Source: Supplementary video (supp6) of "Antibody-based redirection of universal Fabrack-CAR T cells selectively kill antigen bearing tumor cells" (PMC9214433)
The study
The authors build a universal CAR T cell, "Fabrack", whose receptor carries a meditope peptide instead of a tumor-binding domain. The peptide binds antibodies engineered with a matching site (memAbs), which are meant to define the target antigen.

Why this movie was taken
It belongs to a set testing Fabrack T cells on a mixed culture. MDA-MB-468 human breast cancer cells, negative for HER2 and CD33, were made to express either HER2 with GFP (green) or CD33 with DsRed (red). Equal numbers (20,000 each) were plated overnight, then 20,000 human Fabrack T cells, with no stated fluorescent label, were added. Conditions in the set: no antibody, clinical trastuzumab (cannot bind Fabrack), anti-HER2 memAb, anti-CD33 memAb, or both memAbs. The file carries no label; from file order this is probably both memAbs, but that is not certain. Live imaging on a Zeiss Observer Z1, one frame every 10 min for 24 h; single panel; no scale given.

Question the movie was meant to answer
How do the green and the red tumor cells each fare over 24 h with T cells under this antibody condition?

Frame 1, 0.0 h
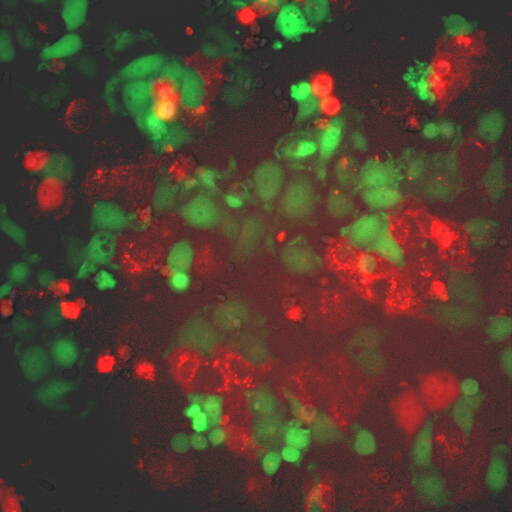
Two tumour lines share this monolayer and differ in the antigen they carry: GFP marks the HER2 cells, DsRed the CD33 cells. Fabrack T cells cannot recognise either on their own. A memAb must coat the tumour cell and dock with the meditope peptide on the receptor. That bridge should cluster the receptors, form a cytotoxic synapse and direct perforin and granzymes into the target. Antibody choice should therefore decide which population dies; if both memAbs are present, as file order suggests, both should be vulnerable.

At the start, most tumour cells are intact and adherent. Many HER2 cells lie flat, with GFP filling cytoplasm and nucleus, so their membranes still hold soluble protein. CD33 cells form broad, spread patches; DsRed is diffuse in some but granular around the nucleus in others, probably from aggregation or lysosomal build-up, since DsRed is a tetramer that resists degradation. Both populations also include compact, bright, rounded cells, and one HER2 cell is broken into blebs beside a CD33 neighbour. Such cells may be dying, loosely attached or, for the smooth ones, dividing, so some death probably predates recording. Small, faint unlabelled bodies between and against tumour cells are probably T cells, but contact alone does not show killing.

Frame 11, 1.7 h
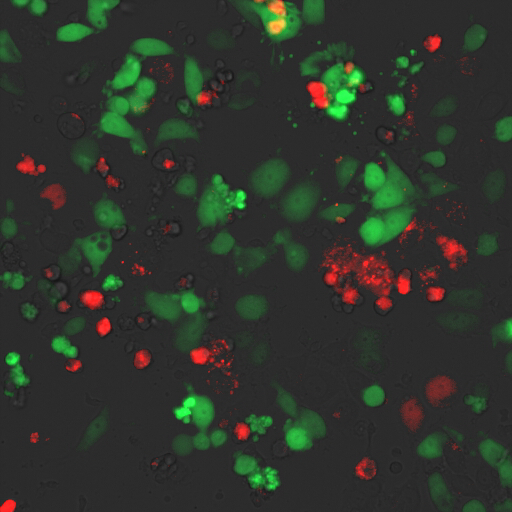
Members of both tumour populations are now dying, while many HER2 cells remain spread and filled with GFP. The attack starts early: above the monolayer's centre, HER2 cells touching rounded CD33 cells lose their flat shape between 0.2 and 0.5 h, draw into a blebbing clump and have scattered GFP-bearing fragments by about 1.2 h. Near the centre, others break into tight clusters of blebs from about 0.3 h. This resembles apoptosis, in which caspase cleavage of ROCK1 drives forceful contraction and blebbing (PMC8087448); granzymes could be the trigger.

CD33 cells are also engaged. Compact DsRed bodies gather along the edge of the large patch from about 0.5 h, many with unlabelled, probably T, cells against them. They could be collapsed CD33 cells or arrivals, because the patch itself keeps its full area to 1.5 h. A few clear, ballooned bodies keep only scraps of DsRed, suggesting membrane failure. The patch's sudden reduction to granules in this frame is mainly a display-contrast change, so it does not show leakage.

Damage to HER2 cells with early T-cell contact on CD33 cells would fit both memAbs, but some of the death predates recording.

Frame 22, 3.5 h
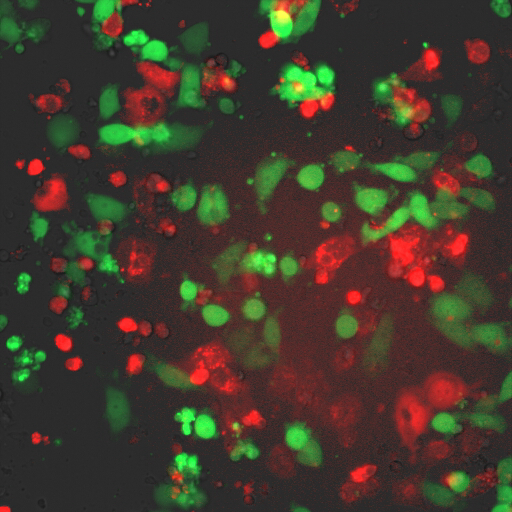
CD33 cells now lose their sheet. The large patch, intact until about 1.8 h, breaks into separate rounded, granular and dense bodies, and its footprint falls by roughly a quarter to a third, mostly after 3.0 h. The shrinkage holds when frames with similar display contrast are compared, so it is real, and small unlabelled cells, probably T cells, sit along its edge. Loss of adhesion and contraction after T-cell attack would explain this, although DsRed is retained and death is not shown. A stretched CD33 cell near the scattered HER2 fragments also contracts between 2.0 and 2.8 h into a mixed clump, probably held together by T cells, while CD33 cells toward the lower margin stay spread.

HER2 cells are changing shape too. Just above the patch, a tight HER2 group separates into spindle-shaped and rounded cells, with a knot of unlabelled bodies among them by about 3.0 h. Of the two broad flat cells beside it, one narrows by 2.8 h and is nearly round by 3.5 h, while the other tapers later. They keep their GFP, so their membranes still hold protein; migration, mitotic rounding or an early response to T-cell contact could each explain the change.

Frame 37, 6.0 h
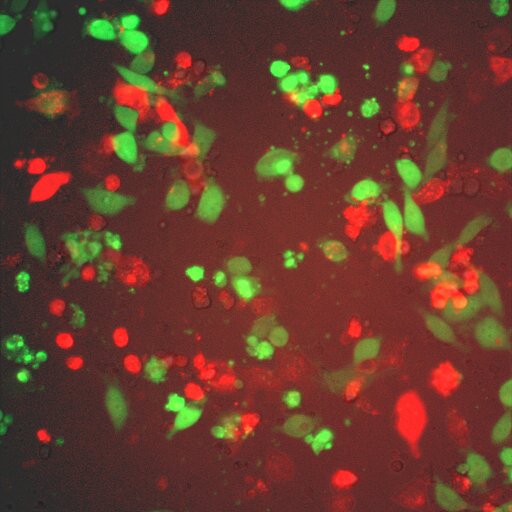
The remains of the CD33 patch are being dispersed and compacted. Already reduced to dense, lobed DsRed bodies by about 4.0 h, it splits between 4.7 and 5.7 h: one group is strung out beneath the HER2 spindles toward the flat HER2 cells at the margin, and the granular cell left at its edge becomes a compact knobbly mass. T cells pulling on loosened targets would explain the movement, though the HER2 spindles beside them also shift.

Of the two large, spread CD33 cells lower down, one is smooth and round by 5.7 h and has a blebbed outline at 6.0 h. That could be early apoptosis, but mitotic cells also round and bleb, so its fate is open. Its neighbour remains large and tailed, still full of DsRed.

HER2 cells diverge. A few more fragment into bleb clusters, including a round cell left of the patch by about 5.2 h. However, most of the group above the patch stays smooth, GFP-filled and spindle-shaped while changing position, which fits migration better than injury. Knots of small unlabelled cells, probably T cells, lie among the tumour groups by 5.7 h, so contact alone has not killed these HER2 cells; whether synapses formed cannot be seen.

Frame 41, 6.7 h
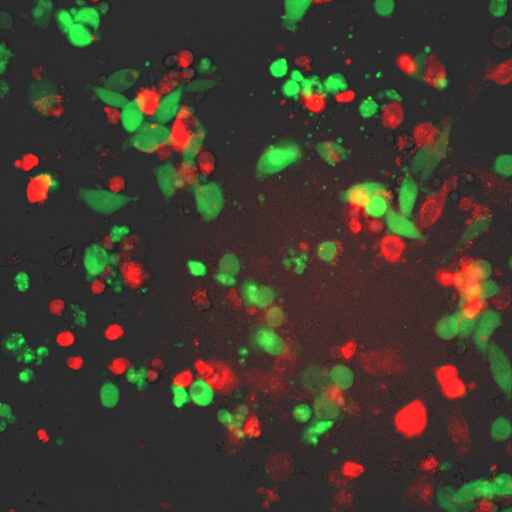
HER2 cells are now also rounding up in several places, so both lines are probably still under attack. A spindle cell above the collapsed CD33 patch pulls in its long tail and is a smooth ball by 6.7 h, while two neighbours stay elongated. Flat HER2 cells beside the patch and an isolated one in the lower left also contract. Two others become round with a dark cavity, perhaps a vacuole or an overlying T cell. These cells keep their GFP, so they have detached without obvious membrane rupture, and some may be entering mitosis. An older bleb cluster dims and turns granular, as if its fragments were starting to leak.

The CD33 cell that rounded and blebbed smooths again, then elongates and pinches into two similar bodies between 6.2 and 6.7 h, which fits cytokinesis, when cells can bleb at their poles. It was therefore dividing rather than dying. Its tailed neighbour, now rounded, could be dividing or dying.

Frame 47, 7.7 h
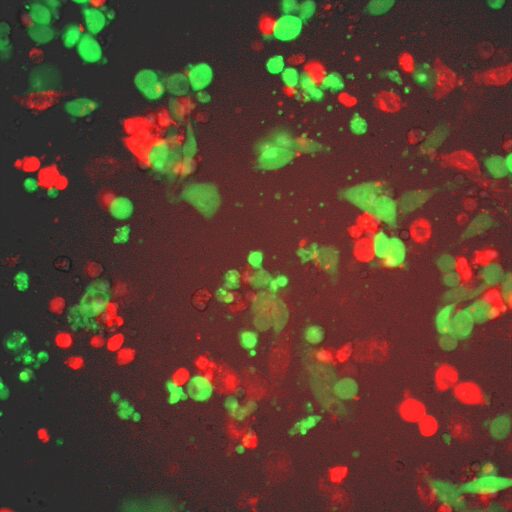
Both tumour populations still contain living, even dividing, cells, while HER2 cells keep dying one at a time. The tailed CD33 cell I left undecided was entering mitosis: it is a smooth ball until about 7.2 h, then elongates and pinches into two DsRed-filled daughters by 7.3 to 7.5 h. The earlier pair has separated and stayed intact. If anti-CD33 memAb is present, these cells have probably not yet received a lethal synaptic hit.

Among HER2 cells, the smooth oval one in the lower left buckles after 7.0 h and is a cluster of blebs by 7.3 h, a speed that fits caspase-driven contraction. Another breaks up near the centre. Yet several rounded HER2 cells there flatten again, so rounding alone does not mark death. In the upper-left cluster, other HER2 cells round but keep their GFP, while CD33 cells spread and merge into a lobed clump. That looks like active movement, perhaps with T cells hidden inside.

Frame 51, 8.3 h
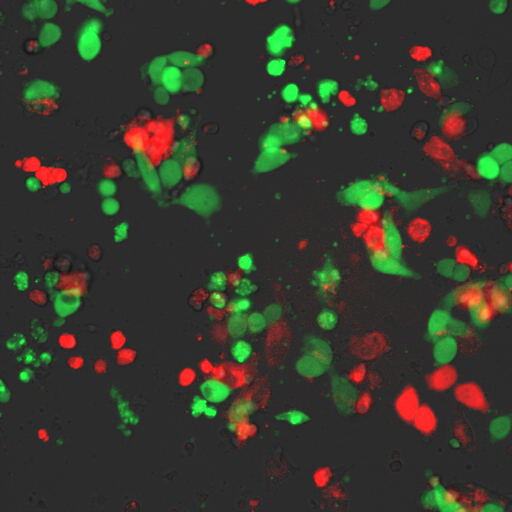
Tumour cells are still dividing under attack, so any killing is incomplete at this stage. Beside the left CD33 clump, a round HER2 cell becomes two equal, smooth GFP-filled cells between 8.0 and 8.2 h, which fits cytokinesis. A tight pair of rounded HER2 cells below the central CD33 cluster flattens into spindles by 8.2 h, so they regained adhesion, probably as new daughters. The recently divided CD33 cells near the lower margin also spread again.

Meanwhile, other HER2 cells are lost. A flat cell beside an old bleb cluster near the centre breaks down from about 7.8 h into a dim, granular clump. A bleb cluster in the lower left crumbles into faint particles, suggesting secondary necrosis after apoptosis. The large oval HER2 cell at the top becomes lobed by 8.3 h, perhaps beginning to bleb. In the upper right, a stretched CD33 cell retracts and rounds against a HER2 cell; movement, mitosis or injury could explain this.

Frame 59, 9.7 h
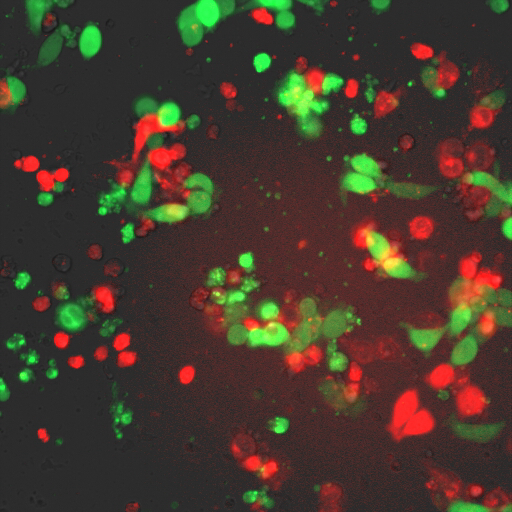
Division is not protecting HER2 cells. The two daughters beside the left CD33 clump stay smooth until about 9.0 h, then break into granular GFP-bearing blebs by 9.5 h, probably by apoptosis. Near the top centre, two spindle-shaped HER2 cells are drawn into the mixed cluster by about 8.8 h, and this becomes a lobed, blebbing mass by 9.5 h. Unseen T cells may be gathering these targets, although tumour-cell adhesion could also do it.

Other changes are reversible. Beside the central-right CD33 cells, an HER2 cell rounds by 8.5 h, stays smooth for about 40 min, then elongates again without losing GFP.

CD33 outcomes also differ: near the right margin, one stretched cell retracts into a ball after 9.2 h and a neighbouring body turns granular, while the lower-right daughters remain spread and intact. Killing therefore appears uneven in both lines. The fluctuating DsRed haze is a contrast effect, not leakage.

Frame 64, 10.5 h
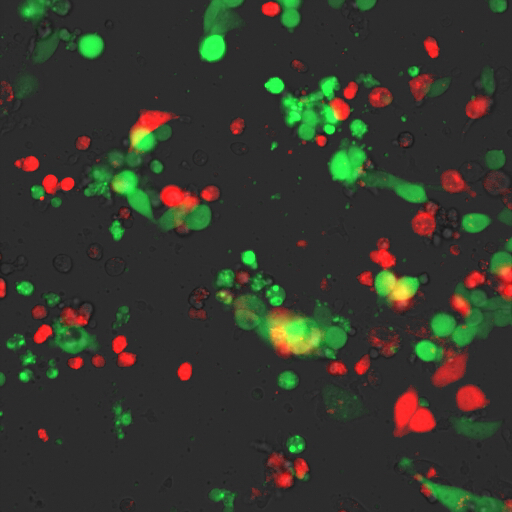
Tumour cells are being pulled into tighter clumps, and HER2 cells within or beside them change shape without a clear outcome. Near the centre, separate HER2 cells and their CD33 neighbours pack into a thick, overlapping mass from about 10.0 h. Hidden T cells may be holding them together, though tumour-cell adhesion could contribute. Above and to the right, two smooth HER2 cells draw together by 10.0 h and are knobbly with edge blebs at 10.5 h, while the elongated HER2 cell touching them stays smooth. Early apoptosis is one reading, but two overlapping, contracting cells with debris attached would look similar, and their GFP is retained.

A compact HER2 body near the lower CD33 cluster swells into a dim sphere holding bright beads, suggesting a late, failing apoptotic cell. In the lower left, the ring-like HER2 cell has a ragged outline at 10.5 h, which may be injury or respreading.

On the right, a cluster of mostly unlabelled bodies, probably T cells, moves against a granular CD33 cell by 10.3 h. That cell keeps its DsRed, so contact has not visibly lysed it. The lower-right CD33 daughters also remain intact.

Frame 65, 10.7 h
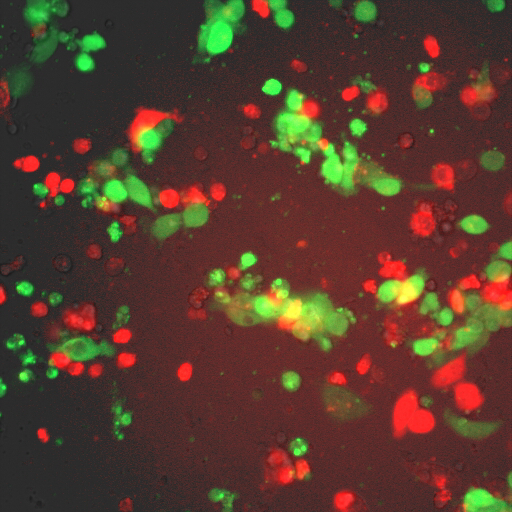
HER2 cells are still remodelling, and some shape changes that could have meant injury reverse. In the upper left, a large smooth round HER2 cell is replaced within one frame by two joined GFP-filled bodies, best explained by cytokinesis, although one is already irregular and fragmentation is not excluded. The ring-like HER2 cell in the lower left is now a smoother spindle, and the knobbly pair right of centre has opened into two elongated cells, though small blebs still surround the pair. In other tumour cells, T-cell hits can be sublethal and repaired within about an hour (PMC8410835); ordinary contraction and respreading would look the same here.

The HER2 cluster above that pair tightens, drawing a CD33 neighbour with it, probably through adhesion or hidden T cells. At the lower-right edge, a long HER2 cell abruptly pulls in its tail and thickens, keeping its GFP. It could be moving, entering mitosis or dying.

The granular CD33 cell still retains DsRed beside its probable T cells, and the lower-right daughters remain intact. The DsRed background is a contrast shift, not release.

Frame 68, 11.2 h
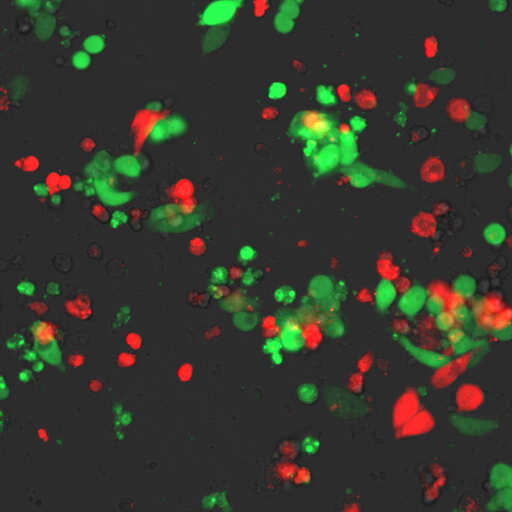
Most surviving HER2 cells are changing adhesion and shape rather than dying, so killing is slow over this half hour. The upper-left pair I left open is now two equal, smooth, GFP-filled balls, which favours cytokinesis over fragmentation. The HER2 cell at the lower-right edge, whose death I had considered, now appears as two smooth, dimmer bodies, perhaps flattening neighbours or daughters. Beside the right-hand cluster, one HER2 cell stretches into a spindle, while a spindle above it rounds by 10.8 h and stays smooth, possibly for mitosis.

Contact is still reorganising the groups. The upper-centre HER2 groups pack together around CD33 bodies, and the central mass loosens, leaving one round, intact HER2 cell beside a bright one edged with blebs. Hidden T cells could drive either change.

In the upper right, a stretched CD33 cell rounds by 10.8 h. The granular CD33 cell beside the probable T cells still retains DsRed, and the lower-right daughters flatten against each other.

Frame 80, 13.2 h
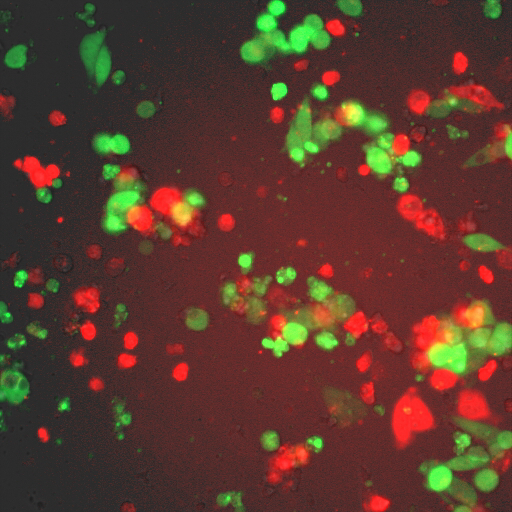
Clustering is drawing in more living tumour cells, and several HER2 cells within the clumps lose their spread form. In the right-hand cluster, flat HER2 cells and their CD33 neighbours pack into a thick mound by 12.5 h. The central HER2 cell that stretches out until 12.2 h has retracted by 12.5 h, leaving dimmer, rounded bodies. The upper-centre group stretches, then by 13.2 h separates into round cells and blebbed bodies, so some are probably dying. Hidden T cells may be pulling these groups together, though tumour-cell adhesion could do the same.

The left CD33 spindle stays stretched until 12.5 h, then rounds into a mixed clump by 12.8 h without losing DsRed, so death is not shown.

Survivors persist in both lines. The upper-left HER2 pair flattens side by side by 12.2 h, confirming division, and the lower-right CD33 daughters remain spread. The granular CD33 cell keeps its DsRed despite hours beside probable T cells, making rapid lysis there unlikely.

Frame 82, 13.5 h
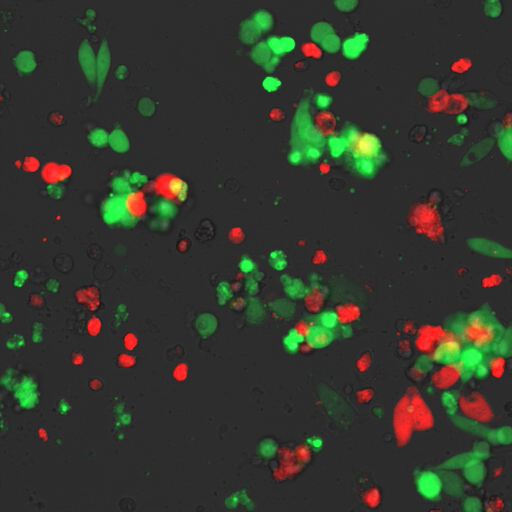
Death remains fast once a cell commits, while clumping spreads. At the lower-left margin, the HER2 cell with ring-like cavities is still rounded at 13.3 h but a coarse cluster of GFP-bearing blebs at 13.5 h, which fits caspase-driven apoptosis. If this is the ring-like cell I judged to be recovering at 10.7 h, that recovery was only temporary. Near the top, a bright HER2 cell becomes ragged at its edge, perhaps starting to bleb.

The two upper-centre groups close their gap within 20 min and join into one thick, mixed mass. Moving T cells bound to several targets could pull them together, but tumour-cell adhesion is not excluded.

In the upper right, the stretched CD33 cell retracts into a rounded body beside its neighbour. The granular CD33 cell and its round partner compact into one mass touched by unlabelled, probably T, cells; DsRed persists, so lysis is not shown. The upper-left HER2 daughters separate into smooth spindles and the lower-right CD33 daughters stay spread, so both lines still have survivors.

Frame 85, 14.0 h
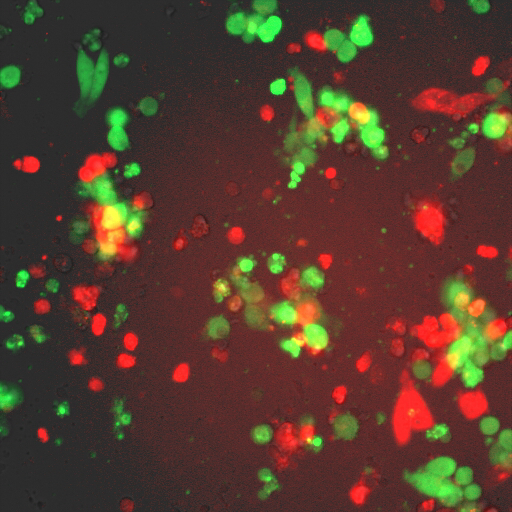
Contraction is spreading through HER2 cells that were still flat, several rounding within 10 to 20 min. The thin, dim cell left of the CD33 daughters rounds by 13.7 h and keeps a mottled, finely knobbly surface to 14.0 h. This fits early apoptosis, but mitosis is possible while it retains GFP. To the daughters' right, an elongated HER2 cell becomes a smooth ball, and the spindle below thickens among rounded neighbours; neither proves death.

The left mixed clump turns over and stretches out within minutes, and the nearby CD33 bodies appear to be drawn into it. Such rapid movement suggests loose attachment and pulling, perhaps by hidden T cells. The upper-centre mass loosens, exposing a smooth HER2 spindle beside dim, granular bodies and a string of blebs, so fates differ within one clump.

The upper-right CD33 cell I described as retracted has spread again, so its rounding was reversible. The CD33 daughters remain spread, while their right-hand neighbour contracts without losing DsRed.

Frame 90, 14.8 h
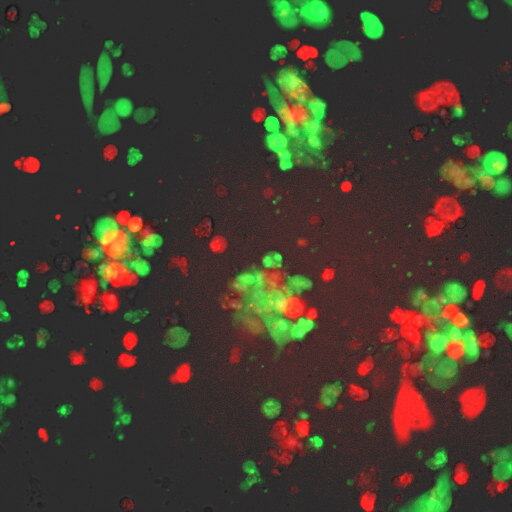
T cells are probably now rounding up tumour cells of both lines into compact, mobile aggregates. The loose central group closes into one dense mass by 14.5 to 14.8 h, and the left clump rounds up and recaptures two CD33 cells it had left behind. Small unlabelled cells, probably T cells, become visible around its rim, strengthening the case that T cells, and not just tumour-cell adhesion, hold it together. The upper-centre HER2 group also packs together by 14.3 h, then stretches.

The mottled HER2 cell left of the CD33 daughters stays round until 14.5 h, then appears to shrink into a lumpy body, favouring apoptosis over mitosis. In the right-hand cluster, an HER2 cell is now a wide, dim sphere, perhaps swelling.

The long-contacted CD33 mass separates again into two DsRed-filled bodies, so neither has lysed. The upper-right CD33 cells round up again, reversibly so far. The CD33 daughters and upper-left HER2 spindles persist.

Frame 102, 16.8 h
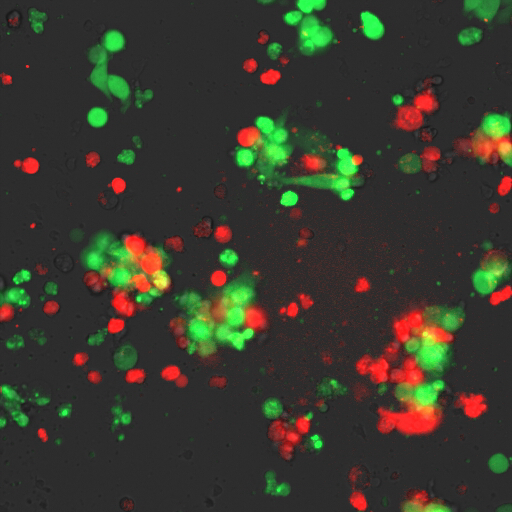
The CD33 daughters that had outlasted most of their neighbours now lose their spread form, so survival until now was not lasting protection. The right-hand mixed clump, with small unlabelled, probably T, cells at its edge, touches the top of the large adherent pair by about 15.0 h; within 20 min the pair contracts by about a third and becomes lobed. The clump then extends over it by 15.8 h and draws it into its base as a dense band. The neighbouring CD33 cell becomes knobbly and multi-lobed by 15.7 h, probably blebbing in apoptosis. Contraction so soon after contact suggests that late T-cell arrival set the timing, although a synapse cannot be seen. The long-contacted CD33 cell spreads at 15.2 h, then appears to be drawn into the mixed clump at the right margin, still with DsRed.

HER2 cells remain vulnerable too: the mottled cell that looked apoptotic fades into granular remnants, suggesting leakage, and a beaded, blebbing cell appears above the central clump by 16.5 h. That clump moves toward the left one as a unit, probably pulled by T cells. Yet a HER2 spindle bridges the loosened upper-centre group, and the upper-left HER2 cells round or elongate while keeping GFP.

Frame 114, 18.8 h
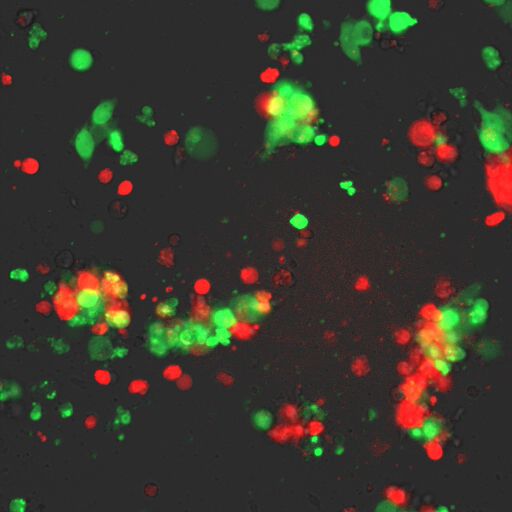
T cells are probably still gathering targets into moving, mixed aggregates. The HER2 spindle bridging the upper-centre group is no longer distinct by 17.2 h as its neighbours pack together; it may have retracted or been pulled in, and its death is not shown. After some loosening, the group is a dense mass with CD33 cells at its edge by 18.8 h. On the right, an HER2 group from the margin joins the mixed clump by about 18.2 h. The contracted CD33 bodies are held at its base, which lengthens into a column. Nearby, the central clump stretches toward the left one, trailing beaded HER2 fragments.

A ballooned HER2 cell with little GFP drifts down from the top between 17.8 and 18.8 h, so it is detached and has probably lost much of its protein, rather than dying anew at its final position.

Killing remains incomplete: upper-left HER2 cells round by 18.2 h, then stretch again, and two at the top flatten beside a bleb cluster. Several isolated CD33 bodies hold DsRed without spreading, so retained label does not establish viability.

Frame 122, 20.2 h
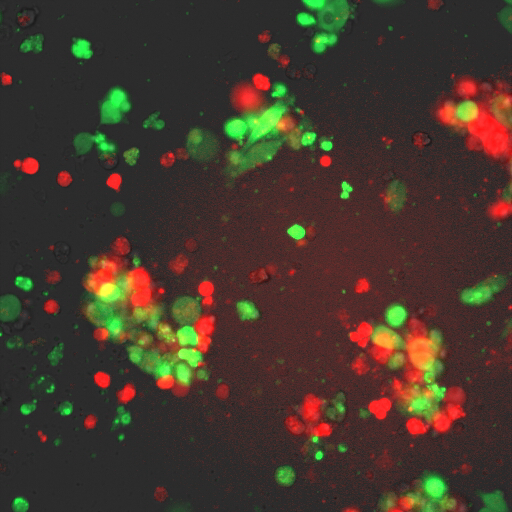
HER2 survivors in the upper left are under renewed pressure, probably from late-arriving T cells, but their fates differ. One stretched cell contracts into a beaded body by 19.3 h with dark, unlabelled cells, probably T cells, pressed against it. By 20.2 h its neighbours are a lobed, rounded mass and a dim sphere, both still holding GFP, so they may be dying or only retracted. The HER2 ball above them stays compact until about 19.5 h, then becomes a cluster of blebs, which fits apoptosis better than mitosis.

The left and central aggregates are bridged by cells at 19.0 to 19.3 h, separate, then fuse by 20.0 h and compact. This fits pulling by motile T cells, with tumour-cell adhesion as a possible aid. On the right, the marginal mass likewise takes in the nearby CD33 group.

The upper-centre mass opens instead, exposing spread, GFP-filled HER2 spindles, so living cells can lie hidden inside a dense clump. Several CD33 bodies remain rounded and DsRed-filled, their viability unresolved.

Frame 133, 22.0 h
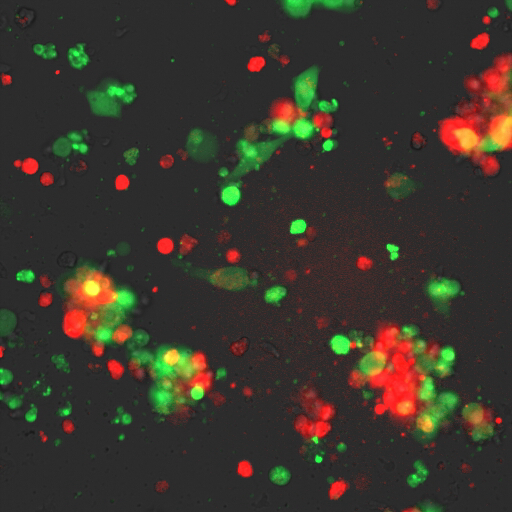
Living HER2 cells persist even inside the aggregates, so capture there is not always lethal. As the fused left and central mass pulls apart by about 21.0 h, a dim, round HER2 cell at its edge flattens by 20.8 h and draws out a long tail by 21.3 h. Renewed adhesion and intact GFP imply a working cytoskeleton and membrane; its DsRed specks could be engulfed CD33 debris or overlap. Dim spheres are therefore not all failing cells.

The two halves compact separately, then regain a thin bridge of cells by 22.0 h. The right-hand mass likewise splits by 20.8 h and rejoins by 21.7 h around a CD33-rich core. This fits shifting pulls from probable hidden T cells, with tumour adhesion also possible.

In the upper left, the lobed HER2 mass spreads again beneath blebs, so its retraction was reversible, though a neighbouring bleb cluster has become beaded, late apoptotic debris. HER2 spindles persist upper-centre, while rounded CD33 bodies show little respreading.

